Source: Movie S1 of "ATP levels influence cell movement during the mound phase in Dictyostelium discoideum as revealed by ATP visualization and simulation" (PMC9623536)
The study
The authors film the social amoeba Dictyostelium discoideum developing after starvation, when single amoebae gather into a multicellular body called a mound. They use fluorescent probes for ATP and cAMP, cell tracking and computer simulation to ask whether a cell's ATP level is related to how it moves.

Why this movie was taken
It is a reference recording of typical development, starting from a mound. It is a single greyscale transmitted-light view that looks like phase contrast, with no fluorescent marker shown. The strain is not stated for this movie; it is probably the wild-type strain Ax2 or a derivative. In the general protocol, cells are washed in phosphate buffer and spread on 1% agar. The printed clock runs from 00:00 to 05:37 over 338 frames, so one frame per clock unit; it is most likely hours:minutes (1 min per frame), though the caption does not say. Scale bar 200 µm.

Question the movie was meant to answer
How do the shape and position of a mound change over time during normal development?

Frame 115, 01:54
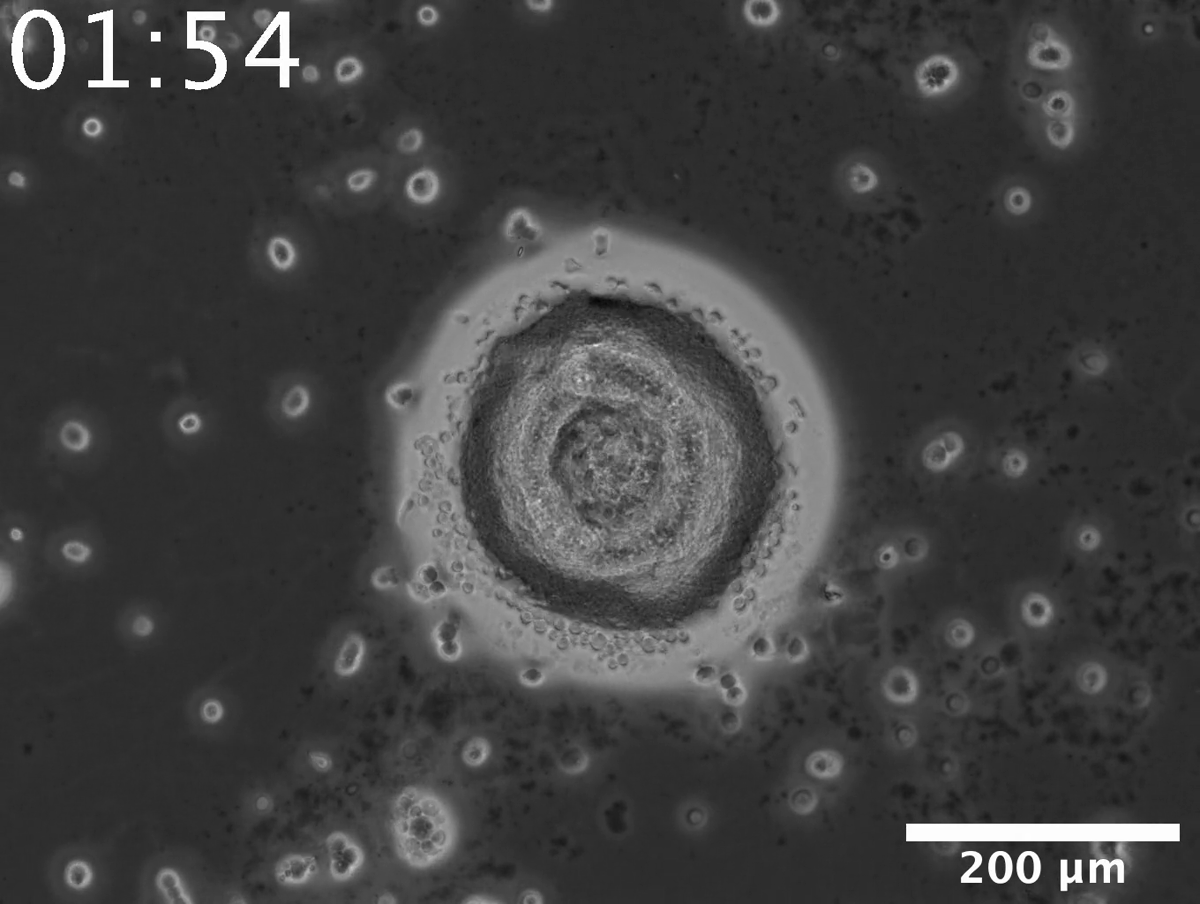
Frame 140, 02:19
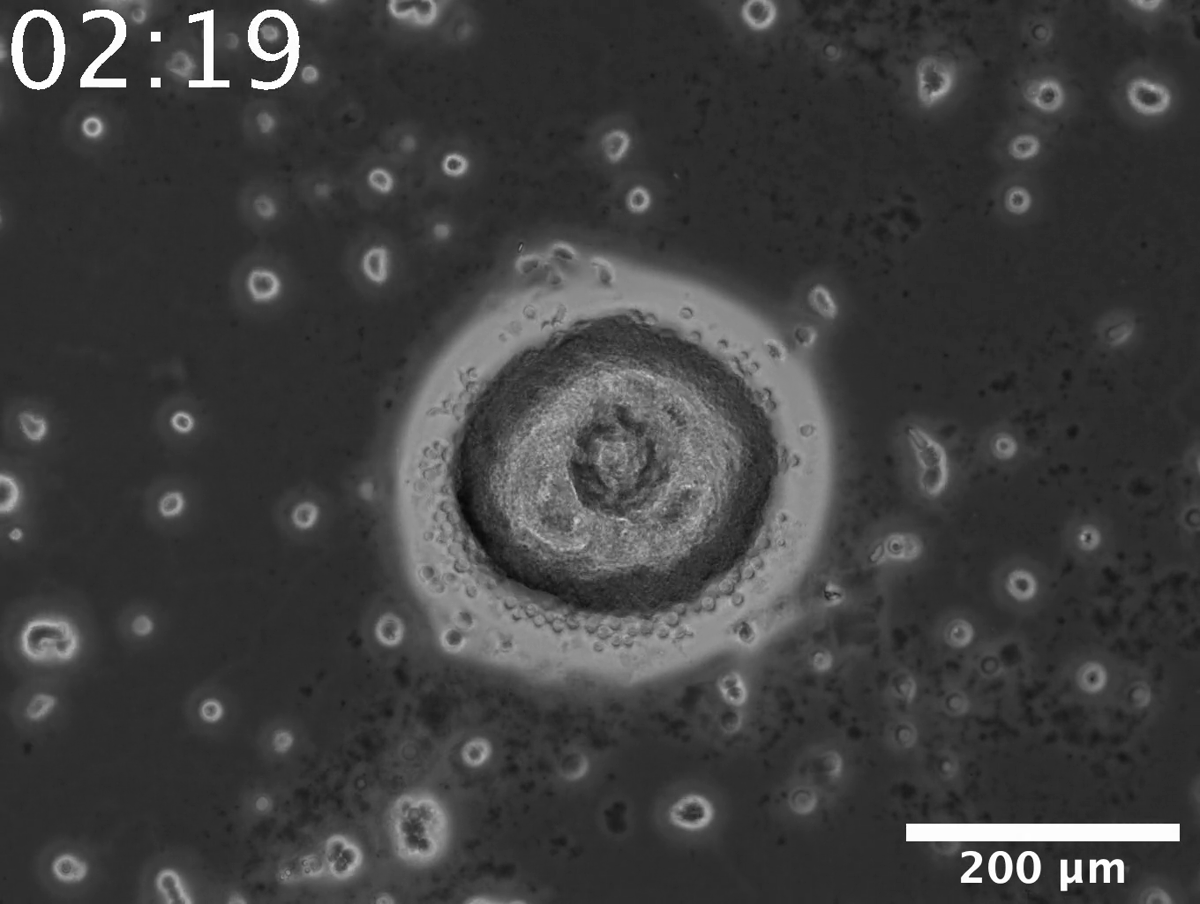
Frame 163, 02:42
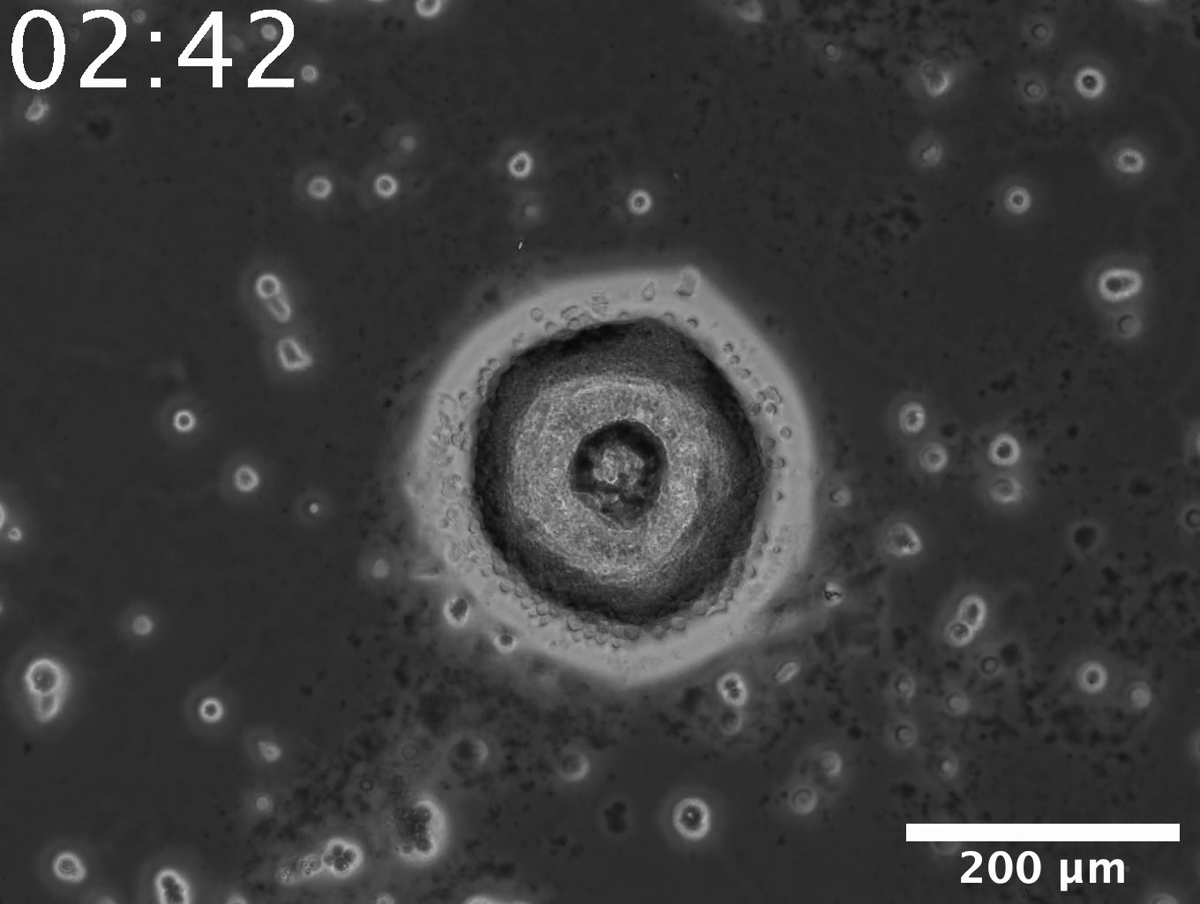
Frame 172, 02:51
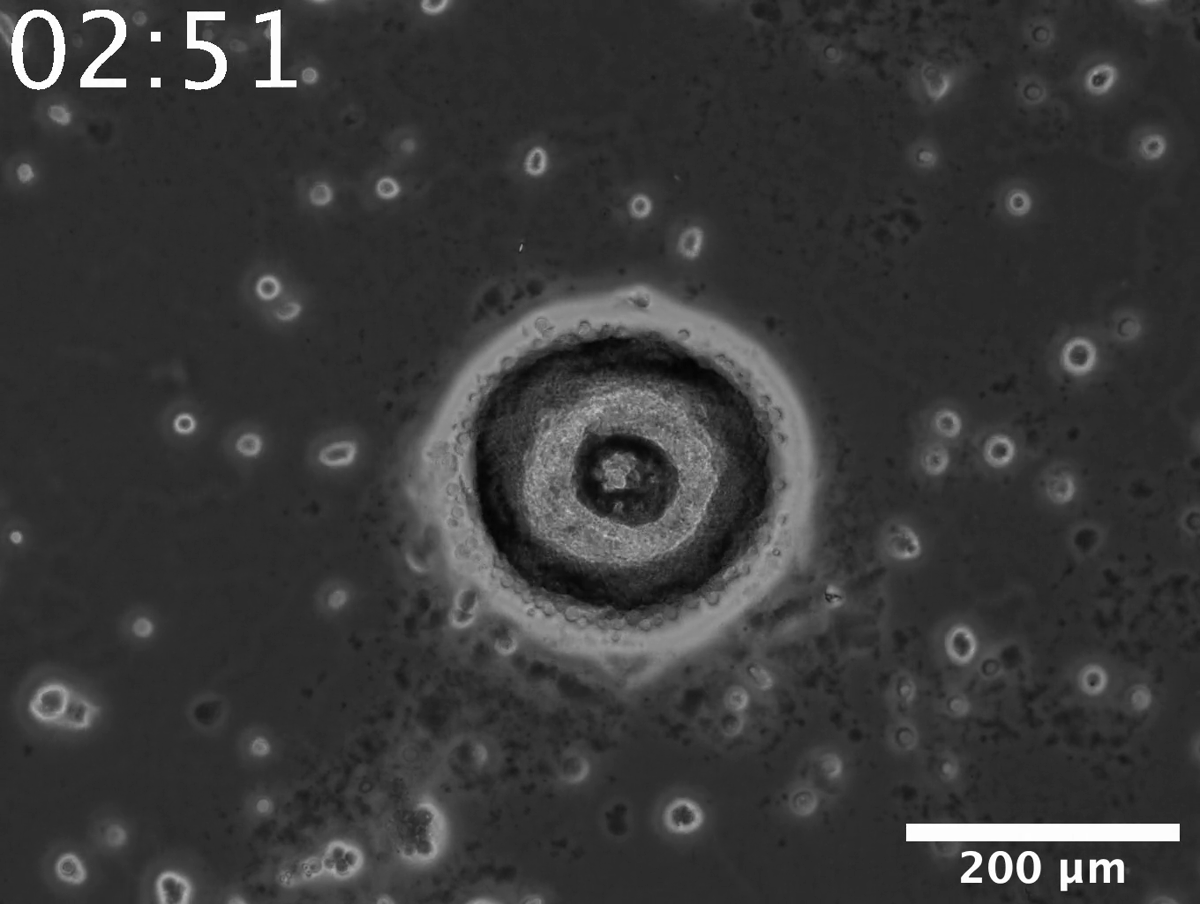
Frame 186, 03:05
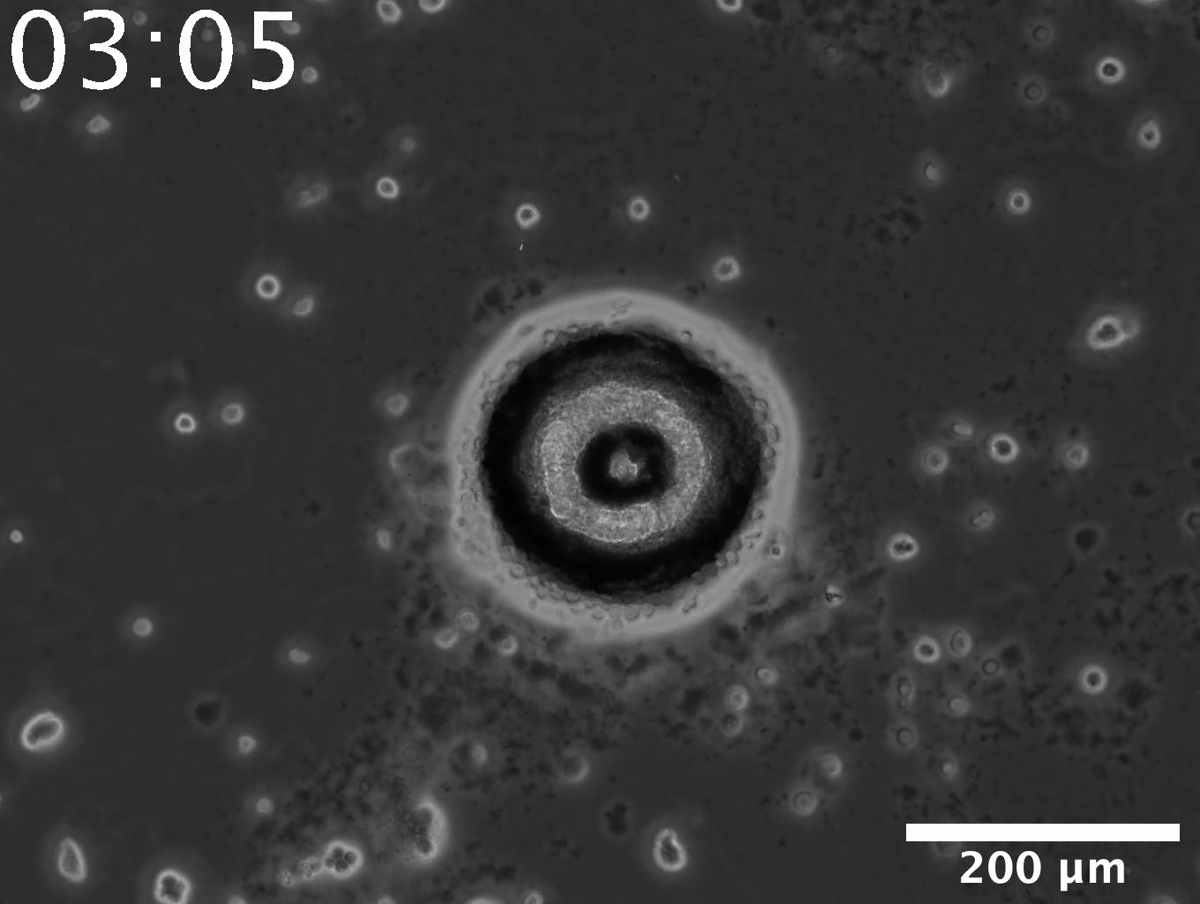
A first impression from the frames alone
The central dark-bordered disc may be a pit or hollow, and the finger may arise beside it. Seen: the disc has a sharp, scalloped edge and a dark crescent just inside one side at 02:05. At 03:22-03:31 its collar closes into a displaced dark spot, while a lobed, cell-textured region appears next to it within the former pale ring; it is this lobe that stretches out by 04:15. Inference: the notes read the disc as a tip seen end-on, but transmitted light cannot tell a steep peak from a steep-walled depression. A transient doughnut-like mound whose ring bulges to form the finger would also fit. A tip leaning over and shifting its refraction pattern remains the more usual explanation.

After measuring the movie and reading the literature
Dark central disc: probably the tip, height untested
A dark-edged disc in the middle of one slime-mould mound could be a pit or a rising tip; a published fluorescence series of the same mound shows tip-type cells clustering inside it, which favours a tip, but its height was never measured.

What is missing comes first: nobody measured the height of this mound's centre, so whether the disc is a peak or a pit is not shown. What follows concerns one mound.

The first reader's description holds. A scalloped disc appears around frame 115, its collar darkens to a tenth of the pale ring's brightness, its dot fades, and from frame 209 a dark spot sits above a pale, cell-textured lobe. Drift, repeated frames and focus jumps do not explain it. One refinement: a new bright head appears at the lower end of the lobe at frames 245-253 and crosses the mound edge.

The best independent evidence is in the source's supplement. Fig S3b is the same mound: five of five panels match frames about 120 to 160, including two pockets beside the disc. In all five, ATP-probe cells form their brightest cluster inside the disc and tighten with time. The paper says such cells gather at the central tip region. So the disc is occupied by the cells expected in a tip. That rules out an empty hole up to about frame 160; it does not rule out a depression floored by those cells, and it says nothing about frames 163-223.

Several measurements go against the tip reading. The dot moves up, away from the lobe, as it fades. None of 93 usable flow tracks links disc to lobe, although 181 of 274 tracks failed. Modelled short tips have centres brighter than the ring, 1.5 to 4.3 times, whereas 0.73 to 0.99 was measured at frames 130-187; deep modelled pits, 0.64 to 0.79, are closer. A bright rim, expected of pits, is present at frames 120-122 (1.18-1.22) though absent at 130-203. I first used that absence against a pit; a blur control showed a pit's rim can vanish too, so I withdraw it. In favour of a tip, a lengthening modelled tip loses its central light, a leaning one leaves a dark back beside a brighter patch, and the protrusion later looks like a convex finger.

No repeat was available: the one other real-cell movie shows aggregation, and the only other mound series, Fig S3a, lacks the dark disc.

Verdict: observation confirmed; pit interpretation undecided by these files. I put a leaning prestalk tip at about 75%, a hollow with a rim-built finger at about 15%, and a second protrusion beside the tip at about 9%. The authors already treat this centre as the tip, so novelty is low. A z-stack or side view between 01:54 and 03:42 would settle it.

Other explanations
1) Pit, hollow or doughnut whose ring bulges into the finger (about 15%). For: all the AGAINST items above; a tilted pit also gives a displaced dark spot. Against: 5 of 5 fluorescence panels of 1 mound show cells concentrated at the disc; stated biology. A depression floored by prestalk cells would pass the fluorescence test, and nothing but phase contrast covers frames 163-223.
2) A central tip stays or sinks back while a second protrusion arises from its flank (about 9%). For: dot and lobe move apart; the dark crescent persists to about frame 250. Against: no second convex peak seen.
3) Focus, drift or compression artefact (<1%): a check.
Caveats: widefield fluorescence, 5% labelled cells, and curved surfaces may concentrate fluorescence (bright mound rim in Fig S3b); clustering of individual labelled cells is already present at 08:00, before the collar.

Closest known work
Nearest: PMC9623536 (source, passages and figures opened): same mound, centre called the tip region from fluorescence; does not discuss the optical pattern, the displaced spot or the fate of the disc. PMC7318147 (opened, passages): prestalk cells sort to the top of the mound and form the tip; confocal maximum projections, no disc analysis. PMC6478855 (opened, passages): prestalk cells sort to the top of the mound to form the tipped mound. PMC3783435 (opened, passages): the tip directs vertical elongation of wild-type mounds. PMC12711200 (opened, searched for hollow, doughnut, side view, mound height and similar: no match). Left as new: only the untested question of whether the finger continues the disc or arises beside it. Searches in checks returned no wild-type mound with a central pit; coverage is the open part of PMC only.

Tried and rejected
Bright-rim test for a pit: first read as evidence against a pit, withdrawn after blur control and re-measurement of frames 118-122. Central-dot brightness: does not decide; early values fit deep pits better than short tips, late fading fits a long tip, and both model classes can give a grey centre. Optical flow: 66% of seeds failed, no positive control, and image texture may lie at a different depth from the refracting surface. First simulation superseded by; all models assume simple shapes, uniform index 1.38 and focus at the agar. Height map, z-stack and side view: cannot be run on these files. Pixel registration of Fig S3b to the movie: not possible, figures are not in the sandbox, so the match is by eye.

